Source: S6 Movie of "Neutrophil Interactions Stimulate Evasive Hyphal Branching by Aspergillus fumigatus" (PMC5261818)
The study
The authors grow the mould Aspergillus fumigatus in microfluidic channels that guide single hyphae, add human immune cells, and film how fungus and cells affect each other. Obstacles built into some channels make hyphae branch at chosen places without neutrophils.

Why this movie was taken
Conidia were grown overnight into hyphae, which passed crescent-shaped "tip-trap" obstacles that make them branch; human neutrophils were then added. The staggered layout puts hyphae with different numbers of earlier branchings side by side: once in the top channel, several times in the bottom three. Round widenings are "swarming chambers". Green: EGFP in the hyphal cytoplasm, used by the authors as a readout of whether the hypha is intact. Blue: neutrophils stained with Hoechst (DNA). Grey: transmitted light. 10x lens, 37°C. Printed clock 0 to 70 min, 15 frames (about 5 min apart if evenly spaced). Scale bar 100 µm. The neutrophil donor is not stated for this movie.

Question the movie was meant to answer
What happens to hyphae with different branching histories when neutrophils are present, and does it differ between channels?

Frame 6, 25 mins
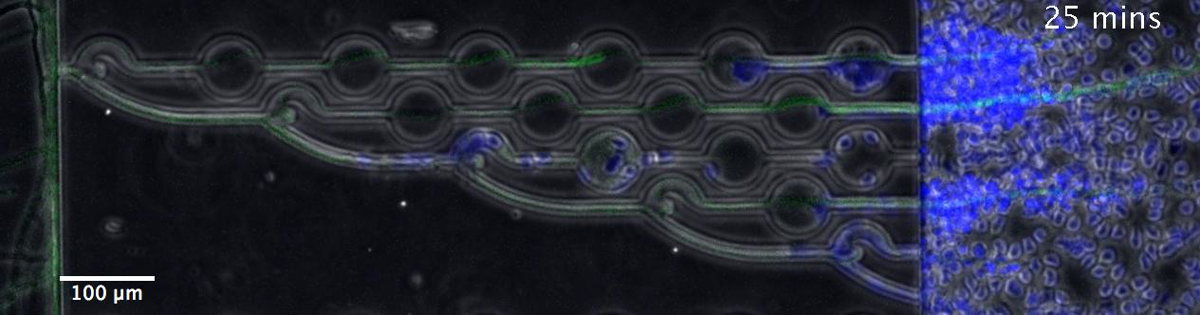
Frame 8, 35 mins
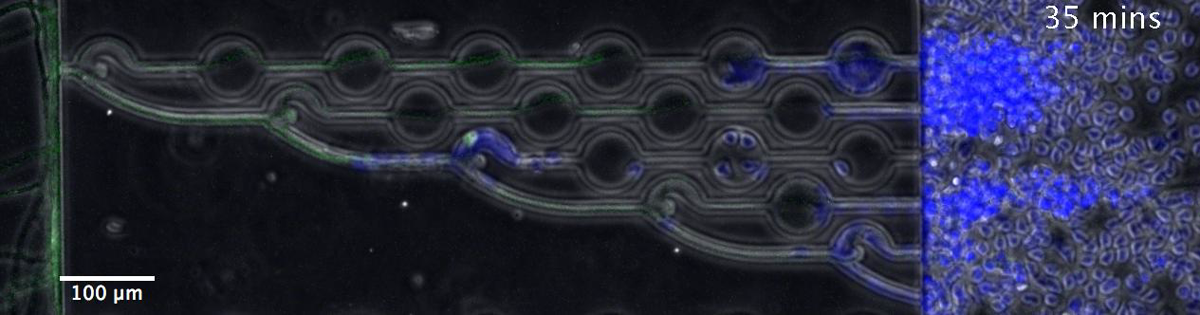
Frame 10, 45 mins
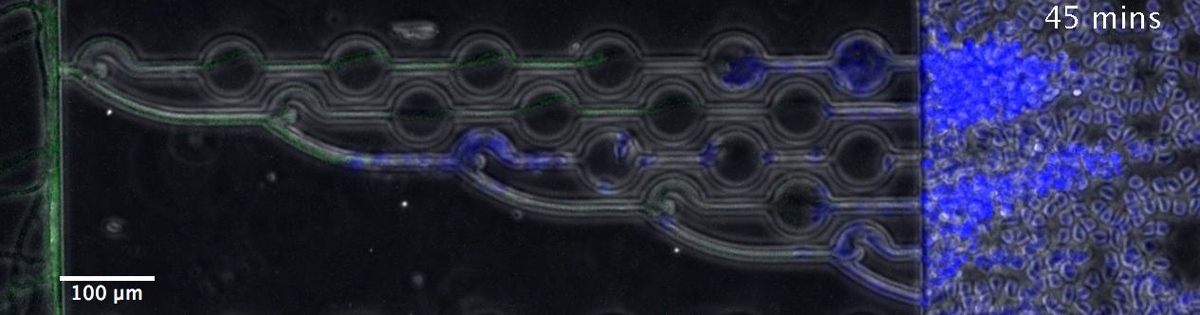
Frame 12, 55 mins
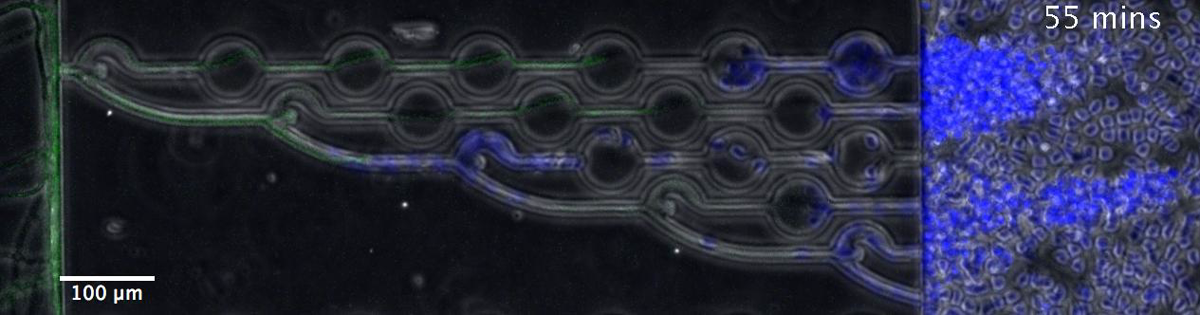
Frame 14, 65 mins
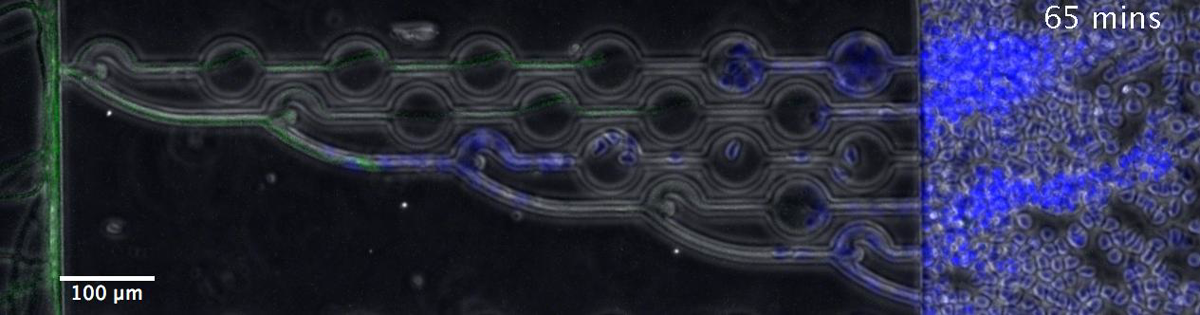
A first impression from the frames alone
Top hypha loses cytoplasm far beyond the neutrophils, then stops at a sharp boundary that holds for 45 min. Seen: between 20 and 25 min most EGFP disappears outward from this chamber, the loss starts about 140 µm upstream of the nearest neutrophils, the signal just upstream brightens, and the boundary does not move afterwards. Known: Woronin bodies plug septal pores in this species. Inference: an outer breach drains connected compartments until a septum seals. The fungus may give up a long outer section, well beyond the attacked part, to protect the colony. The brightening next to the seal suggests cytoplasm collecting there, or a shift in focus or hyphal position.

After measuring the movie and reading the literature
Attacked mould hypha empties to a fixed boundary
In one of four mould filaments attacked by human neutrophils, most of the contents vanished within one five-minute frame back to a sharp point about 140 µm behind the nearest neutrophils in its channel, and that point stayed put for 45 minutes, as it would if an internal cross-wall had been plugged.

The test that would prove a sealed septum cannot be run here: nothing marks septa, plugs or walls, and frames are five minutes apart. What follows separates what is seen from what is inferred.

When neutrophils breach a fungal filament, how much is lost? The least-branched hypha gives one clear answer. It carries EGFP along its length until 20 min. By 25 min signal beyond one point in a chamber has dropped by over 90% near that point, then goes to about zero. The point does not move: it is the largest drop along the hypha in 10 of 10 later frames, within a few µm. The hypha behind it stays green. Neutrophils in that channel stop about 140 µm away. Drift, saturation and fading do not explain it.

At 25 min least signal remains beside the boundary and most beyond the outlet, where neutrophils are densest. Outward flow from a closed end would leave this, but Hoechst overlap could inflate outer values.

Counting all four hyphae narrows the claim. The second also empties within one frame, but its edge is found in only 5 of 9 frames and EGFP remains beyond it. The third fades over two intervals with weak steps beside its neutrophils. The fourth had its step from the start. So the finding rests on one hypha, with partial support from another. Three other movies gave no clean repeat.

The best explanation is an outer breach and a plugged septum. The septum, plug and breach site are inferred. Sacrifice of a long section to protect the colony is not supported: in A. niger, apical compartments average about 358 µm, so one or two could account for the loss. The brightening beside the edge begins before the loss and is unexplained.

The paper uses EGFP loss as its measure of killing and prints this hypha in Fig 9B, without comment on the boundary in the passages and figures examined. Its arrowheads call this hypha intact at 30 min and the second killed, whereas most EGFP leaves this one first; complete loss may have been the criterion.

Containment by septal plugging is known in A. fumigatus after caspofungin, and septa have been suggested to protect against damage in a neutrophil study. This is a modest new case: EGFP loss at the outlet need not mean loss of EGFP along the whole hypha. Whether the upstream part survives is untested.

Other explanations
Rivals 1-4 are alternatives to sealing; rival 5 is a version of it.

1. Focus or position change: about 5%. For: the hypha curves in the chamber and its end shifts. Against: 10 µm deep channels, loss spans straight channels, chambers and the outer compartment together, neighbours and wall pattern stay in focus.

2. Hypha snapped and outer part displaced: about 6%. For: sharp end; the wall cannot be resolved at 10x. Against: faint green stays along the same path at 25-30 min.

3. Bleaching, scaling or compression: about 2%. Against: upstream part and 2x hypha stay bright in the same frame. Compression limits edge width and frame 4-6 amplitudes.

4. Oxidant quenching or local death without leakage: about 7%. Against: lowest residual is farthest from neutrophils, though Hoechst overlap weakens this.

5. Septum closed before the breach: about 25% of the sealing case. For: in frame 4 there is a strong step at x 603 with lower signal upstream. Against: the step is unremarkable in frames 1-2 (ranks 0.17, 0.74), reverses sign by frame 5, and frame 4 is blocky.

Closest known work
Nearest: PMC11069582 (opened): in A. fumigatus, caspofungin lysis is contained to the tip compartment by septal plugging and new tips emerge behind blocked septa. Same species and outcome; drug instead of neutrophils.

PMC5519613 (opened): laser cutting of A. niger; Woronin bodies limit damage and subapical compartments back up growth.

PMC5345055 (opened): A. fumigatus Woronin bodies protect against cytoplasmic bleeding; no neutrophil imaging in the passages read.

PMC10174577 (opened): live imaging of human neutrophils killing A. fumigatus germlings by RFP loss; says septa protect compartments, but does not isolate septation.

PMC10312919 (opened): YakA-controlled septal plugging under stress.

PMC8376064, PMC8809332: abstracts only, not opened.

Left as new: one measured hypha (plus one partial) in which loss under neutrophil attack stops at a fixed point beyond the neutrophils.

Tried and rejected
Drift, saturation, bleaching and global rescaling rejected. Frame 15 is brighter overall, so it is not used for recovery claims.

A repeat in all hyphae of S6 was tested by a step scan and failed: 1 clear, 1 partial, 2 not.

A repeat in S1 was sought and not found: EGFP there has steps near branch points and fluctuates between frames.

3rd row (direct contact): an edge near x 370 holds from frame 9, brightens to 516-549 in frames 13-14, and green appears beyond it in frame 15. Refilling or regrowth is possible but unproven. It is next to neutrophils, so it is not counted.

Transmitted light showed no septum at the boundary.

